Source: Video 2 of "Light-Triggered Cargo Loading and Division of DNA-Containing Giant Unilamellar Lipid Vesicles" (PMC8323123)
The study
The authors build synthetic-cell compartments from lipid vesicles and test what the membrane-inserting photosensitizer Chlorin e6 (Ce6) does to them under 405 nm light, which generates reactive oxygen species that peroxidize membrane lipids. No living cells are involved.

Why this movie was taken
It tests the light treatment on a vesicle carrying an information-storing substance. A DOPC GUV was loaded with 5 µM single-stranded DNA during electroformation, osmotically deflated to give excess membrane area, mixed with Ce6 added from outside, then selected and illuminated with a 405 nm laser. Single-panel confocal time series: membrane (Rhodamine-PE) in orange; DNA (Atto488) in blue in the paper's figure, appearing pink to violet in the movie's overlay. The printed clock runs from 0 to 53 s over 100 frames (about 0.5 s per frame if evenly spaced). Scale bar 10 µm. The exact illuminated area is not stated.

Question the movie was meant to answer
Does the shape of a deflated, DNA-loaded vesicle change during illumination, how and when, and where is the DNA signal over time?

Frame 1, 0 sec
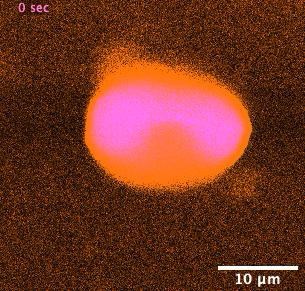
This is a minimal synthetic cell: one DOPC bilayer enclosing single-stranded DNA, with no cytoskeleton or motors, so its shape follows from membrane area, enclosed volume, spontaneous curvature and bending elasticity. Osmotic deflation has removed water while keeping the lipid, leaving more membrane than a sphere of that volume needs. Ce6, added from outside, inserts into the bilayer, probably mostly the outer leaflet at first. Under 405 nm light it makes reactive oxygen species that peroxidize DOPC's unsaturated tails; in other work, such lipids take up more area per molecule. Whether one leaflet expands more is uncertain: in DOPC vesicles with a different sensitizer, hydroperoxides were inferred to form in both leaflets because singlet oxygen crosses the bilayer, and only the slower contact reactions were one-sided (PMC11481189). Heavy oxidation could instead make the membrane leaky. The experiment asks whether the vesicle reshapes and still keeps its DNA.

At 0 s the vesicle is a single, non-spherical body, roughly 21 by 16 µm, consistent with excess area. The Atto488-DNA lies inside as two broad lobes joined by a bridge and indented on one flank, with no obvious signal outside, so the cargo appears contained. The indentation probably marks a flank that slopes out of the optical section, or a concave fold, rather than DNA sorting, since free strands should spread through the lumen. Two faint membrane hazes already sit against the vesicle, so some attached or neighbouring membrane precedes any reshaping. Rhodamine-PE signal is too saturated to trace the bilayer there.

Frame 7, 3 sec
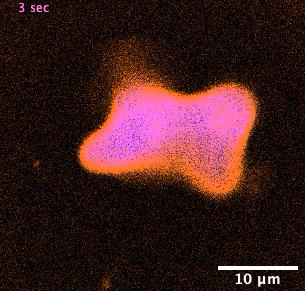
The vesicle leaves its compact shape and grows four blunt arms with concave flanks between them, like a starfish. It changes little for about the first 1.5 s, then its flanks draw inward and the arms emerge within roughly the next second. This delay fits peroxidized lipid building up until the old shape is no longer stable, though when the laser started is not shown. Area-difference models produce starfish vesicles (PMC13108887), so an outer leaflet relatively expanded by Ce6 could drive this by favouring outward curvature. Oxidation spread over both leaflets would instead add membrane area without choosing a side; the frames cannot separate the two.

The DNA moves with the lumen into the arms, least strongly into the arm that grows from the DNA-poor flank, and no cloud appears outside, so there is no sign of gross rupture. That flank keeps a soft membrane edge and a graded fall in DNA as it reshapes, which supports lumen sloping out of the optical section rather than DNA sorting. The membrane channel dims on the vesicle and in the surrounding solution, most steeply in the first second, probably through bleaching of Rhodamine-PE and perhaps of fluorescent Ce6, so the smaller cross-section need not mean lost volume.

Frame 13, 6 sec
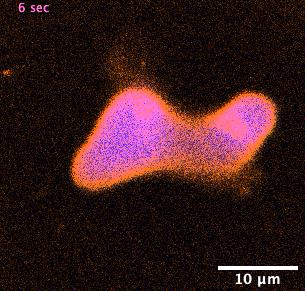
The vesicle trades its starfish shape for a lopsided two-lobed one, the first sign of a waist. Two arms at one end merge into a broad lobe as the concave flank between them straightens. At the other end, one arm shortens over about 2 s while its neighbour narrows and extends. The body lengthens from about 23 to 27 µm and its middle thins from about 10 to 7 µm. With no motor to pull it, the bilayer is probably sliding toward a shape of lower bending energy as its leaflet areas keep changing. Fewer lobes with a waist fits a still-growing preference for outward curvature, but the lost arm may partly have tilted out of focus, since that side stays blurred. The faint membrane haze beside it does not decide this, because it was there before the arm formed.

DNA stays continuous between the lobes with none visible outside, so the compartments remain connected. Its weaker signal in the waist probably reflects less lumen in the optical section. A membrane-rich patch persists at the arm's base, perhaps a fold or membrane seen face-on.

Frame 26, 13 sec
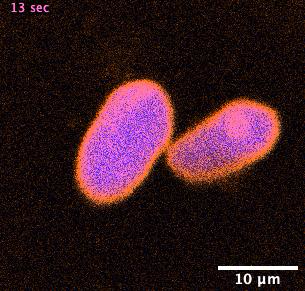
The vesicle now pinches its broad waist into a tight neck, leaving two DNA-filled compartments. The waist narrows gradually to about 5 µm by 8 s, then collapses to roughly 1 µm within the next second. This speed-up suggests an instability: once the outer leaflet has expanded enough relative to the inner one, a narrow neck probably costs less bending energy than a wide waist. No protein ring is needed.

From 9 to 13 s the neck stays closed or nearly so, and the lobes round their facing ends and tilt against each other about the contact point. Both remain elongated, about 16 by 10 and 14 by 8 µm, so each still carries excess membrane. DNA fills both and none is visible outside or in the neck, so lumen was partitioned without gross leakage. Whether the bilayer has severed is unresolved, because a closed neck and two touching vesicles look alike here. The membrane-rich patch travels with the smaller lobe and becomes rounder, so it may be a bud or internal vesicle rather than a simple fold.

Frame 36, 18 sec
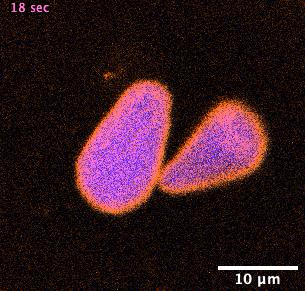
Each compartment now reshapes separately, turning from a capsule into a pear, which suggests that pinching the first neck left both with excess membrane and a continuing preference for outward curvature. The larger one draws its far end to a point by 15 s, rounds that tip by 16 s with shallow concave flanks below it, then straightens into a taper about 17 µm long. The smaller one narrows toward the contact and broadens at its free end. Pears fit an expanded outer leaflet, but the quick changes also suggest slack, low-tension membrane. No second neck closes.

The contact slides roughly 3 µm along the larger compartment toward its broad end without separating. A closed neck could drift this way in a fluid bilayer, but adhesion between separate vesicles would look similar.

DNA stays in both compartments, with no external cloud. The rounded membrane-rich patch in the smaller one spreads into a faint haze, so my bud or internal-vesicle reading is weaker; membrane seen face-on is likelier.

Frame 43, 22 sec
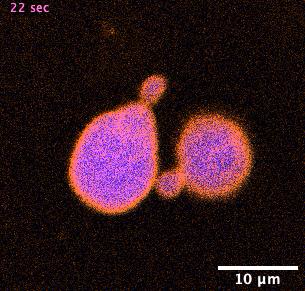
Each compartment now forms a second neck and pinches off a small bud, so the reshaping that divided the original vesicle repeats at a smaller scale. In the smaller compartment, the narrow end at the contact becomes a short tube by 19 s, swells at its tip by 20 s and is a roughly 3 µm bud by 21 s. The larger one follows about a second later: its taper thins, then beads into a similar bud by 22 s. A small sphere has much membrane for little volume, so budding probably takes up excess area and satisfies the preference for outward curvature. Accordingly, the smaller body rounds to about 10 µm across, while the larger remains egg-shaped, about 14 by 11 µm, probably with some slack left.

The first bud still bridges the two bodies, and the second stays attached; whether any neck has severed is unresolved. DNA enters both buds, with none visible outside. Its weaker signal there probably reflects less lumen in the optical section.

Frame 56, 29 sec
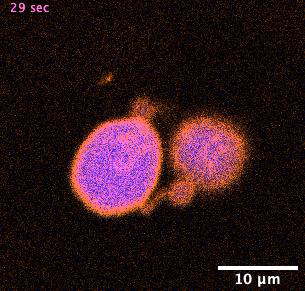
The two main bodies keep shedding their slack into smaller structures, and the membrane between them now resolves into a chain of small beads joined by a thin tube. The bridging bud stretches to an ellipsoid by 24 to 25 s. By 27 s it is a roughly 3 µm bead on the smaller body and a 1 µm bead at the larger one, and a fine strand links them by 29 s. Beads and narrow tubes store much membrane in little volume, as expected if outward curvature is still favoured. This strand makes continuous membrane likelier than simple contact between separate vesicles, although an adhesion tether could look similar.

The larger body shortens from an egg to about 13 by 11 µm as its own bud elongates, briefly looks double, then becomes a dim bead, probably tilting out of focus. DNA fills both bodies with no external cloud. The smaller body's weaker DNA signal accompanies a blurrier rim, so defocus is likelier than leakage. Membrane-rich streaks shift over the larger lumen from about 24 s and look like a ring only at 29 s, so they are likelier changing tubules or folds than one stable internal vesicle.

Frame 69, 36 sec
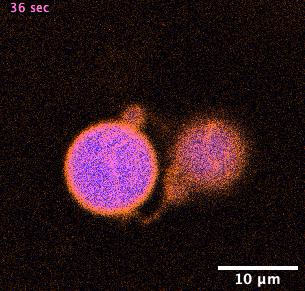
The larger body finishes handing its slack to attached structures: its remaining corners smooth out and by 33 s it is a near sphere about 11.5 µm across, then stays that way. A sphere has the least area for its volume, so its spare membrane now probably sits in buds and tubes, although some membrane shrinkage or loss cannot be excluded.

The strand beside the bridging bead becomes a longer, curved thread by 34 s that bends from moment to moment. A floppy thread fits a low-tension lipid tubule favoured by outward curvature better than a tether under pull. At 34 to 35 s another short thread leaves the larger body near the end of the first, and a faint one runs from its bud toward the smaller body, both drifting through focus. The two bodies may still be linked, so scission remains unproven.

DNA evenly fills the larger lumen with no external cloud. The smaller body's signal stays weak alongside its blurred rim, still favouring defocus. Membrane-rich streaks keep shifting over the larger lumen without a fixed outline, which fits mobile tubules or folds better than a stable internal vesicle.

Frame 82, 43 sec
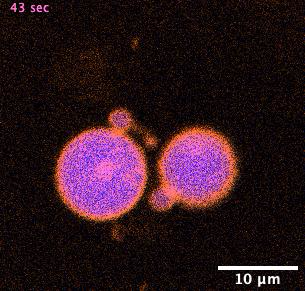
The system has nearly settled: both main compartments are now spheres, with little slack left in their own membranes and spare lipid held in attached buds and tubules. The smaller body comes back into focus between 39 and 42 s as a sharp-rimmed sphere about 9.7 µm across, filled with DNA about as brightly as its 11.4 µm neighbour. This recovery confirms that its earlier dimness was defocus, not leakage. If both are true spheres, the lumen was split roughly 60:40, and enclosing it this way takes about 25% more membrane than one sphere would, area that deflation and possibly oxidation supplied.

Each body keeps a DNA-containing bud of about 3 µm. The lower thread curls into a loop between the larger body and the other's bud at 37 to 39 s, then leaves the plane in pieces. A beaded strand from the larger body's bud now points toward the smaller body but ends at a small bead. About 1.5 µm separates the bodies, yet an out-of-plane tubule could still join them, so scission remains unproven.

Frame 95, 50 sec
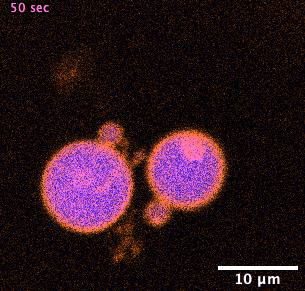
The division product is now stable: the two main compartments stay spherical at about 11.3 and 9.7 µm, each keeps its roughly 3 µm bud, and no new neck forms. With little slack left in the main membranes, further reshaping would require taking lipid back from buds and tubules, or stretching the bilayer. Whether peroxidation has also slowed cannot be told.

The bodies drift the same way, but the larger travels farther (about 2.4 versus 1.4 µm), and their gap stays near 1.5 to 2 µm. A beaded strand appears to span this gap at 48 to 49 s, then only a bead is clear at 50 s. This keeps a membrane link possible, while shared fluid flow could explain the common drift.

On the smaller body, a membrane-rich patch about 3 µm wide sharpens inside the rim from 45 s. The rim is sharp in the same section, and DNA is about 10% weaker in the patch than elsewhere at the same depth, so folded or vesicular membrane inside the lumen is likelier than an overlying bud. A second patch, about 2 µm wide, wanders near the centre of the larger lumen with almost no DNA deficit, so its height is less certain. DNA still fills both lumens and buds, with no visible leakage.

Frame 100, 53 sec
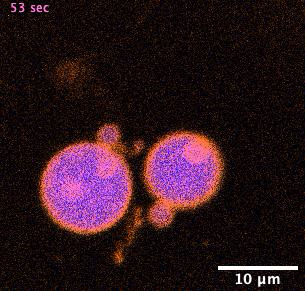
The divided vesicle keeps its shape to the end of the movie, while its spare membrane stays mobile. The two main compartments remain spheres of about 11.4 and 9.8 µm, roughly 1.5 µm apart, each with its bud. With little slack left, they probably cannot reshape much further. The tubule between the larger body and the smaller one's bud changes from a loop at 50 to 51 s into a strand about 7 µm long by 53 s, probably a flexible, fluctuating tubule rotating through focus.

In the larger lumen, a membrane-rich streak 3 to 4 µm long at 51 s becomes a rounded patch near the rim by 53 s, while the central patch persists. DNA is 10 to 15% weaker along the streak and in the smaller body's lasting patch, and both rims are in focus, so these two structures are probably internal tubules or vesicles that displace a little lumen. The central patch shows almost no DNA deficit and could lie above or below the section. Whether they are inherited or formed under light is unknown.

DNA fills both lumens and buds with no visible cloud outside, so division partitioned the cargo without gross leakage. Final scission remains unproven.

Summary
This synthetic cell is a deflated DOPC bilayer enclosing DNA. Ce6 under light probably peroxidizes the lipids, adding membrane area and, if the outer leaflet expands more, favouring outward curvature; the spare membrane lets the vesicle reshape without motors or protein rings. After about 1.5 s with little change, the compact vesicle became a starfish by 3 s, then a two-lobed body with a waist by 6 s. The waist collapsed to a tight neck between 8 and 9 s, giving two elongated, DNA-filled compartments. These became pears (15 to 18 s), and each pinched off a bud of about 3 µm by 22 s. Further beads and thin tubules appeared, and the bodies rounded as slack probably moved into these structures. The larger body was near-spherical by 33 s, and the smaller was clearly so when refocused by 42 s. From 43 to 53 s both stayed spheres, about 11.4 and 9.8 µm across, while tubules kept moving.

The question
Yes, shape changes strongly, and the movie answers how, when and where the DNA is clearly: deformation by 3 s, a closed or nearly closed neck from 9 s (13 s frame), budding by 22 s, and stable spheres at 43 and 53 s. DNA stays inside throughout, entering both compartments and both buds. No external cloud appears, and the DNA signal in the larger lumen stays within about 5% from 10 s to the end, so gross leakage is not seen; a slow leak could be missed. The movie only partly answers whether division is complete, because a closed neck or out-of-plane tubule could still join the bodies; in other vesicles, closed necks persist until a higher curvature threshold severs them (PMC7021675). It cannot by itself show that light or Ce6 is the cause, since laser onset is unmarked and it holds no control. The paper's companion movie supplies them, one vesicle each: a deflated vesicle with Ce6 under 405 nm light pinched into two spheres by about 14 s, one without Ce6 stayed single for at least 46 s, and an undeflated one with Ce6 grew slack, then rounded up without dividing. Division there needed both deflation and Ce6.

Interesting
1. Division repeats at a smaller scale: after the first neck closes, each compartment buds within about a second of the other (20 to 22 s). A shared, still-growing leaflet mismatch could set this timing, but in other work hydroperoxides were inferred to form in both leaflets (PMC11481189), so general area gain is an alternative. I am confident of the sequence, much less of the cause. Switching light off after the first neck, or comparing Ce6 outside only with Ce6 on both sides, would test it.

2. Membrane-rich patches lie inside both spheres at 53 s. In the smaller sphere's patch and the larger one's streak DNA is about 10 to 15% weaker, which suggests internal tubules or vesicles. They could mean preferred curvature later reversed, or be inherited: a patch already marked the smaller lobe from 3 s, and some electroformed pure-DOPC vesicles carry inward or outward structures without treatment (PMC6081385). Confidence is moderate that they are internal, low on origin. Fast z-stacks from before illumination and an external membrane-impermeant dye would help.

3. Beaded, mobile tubules persist between the bodies, probably storing excess lipid and perhaps linking the compartments. Faint membrane hazes beside the vesicle at 0 s, and buds on the companion no-Ce6 vesicle before light, mean some may predate the reaction. Confidence is high that they exist, low that they connect. Bleaching Rhodamine-PE or Atto488-DNA in one body and watching the other, or pulling the bodies apart, would test continuity.

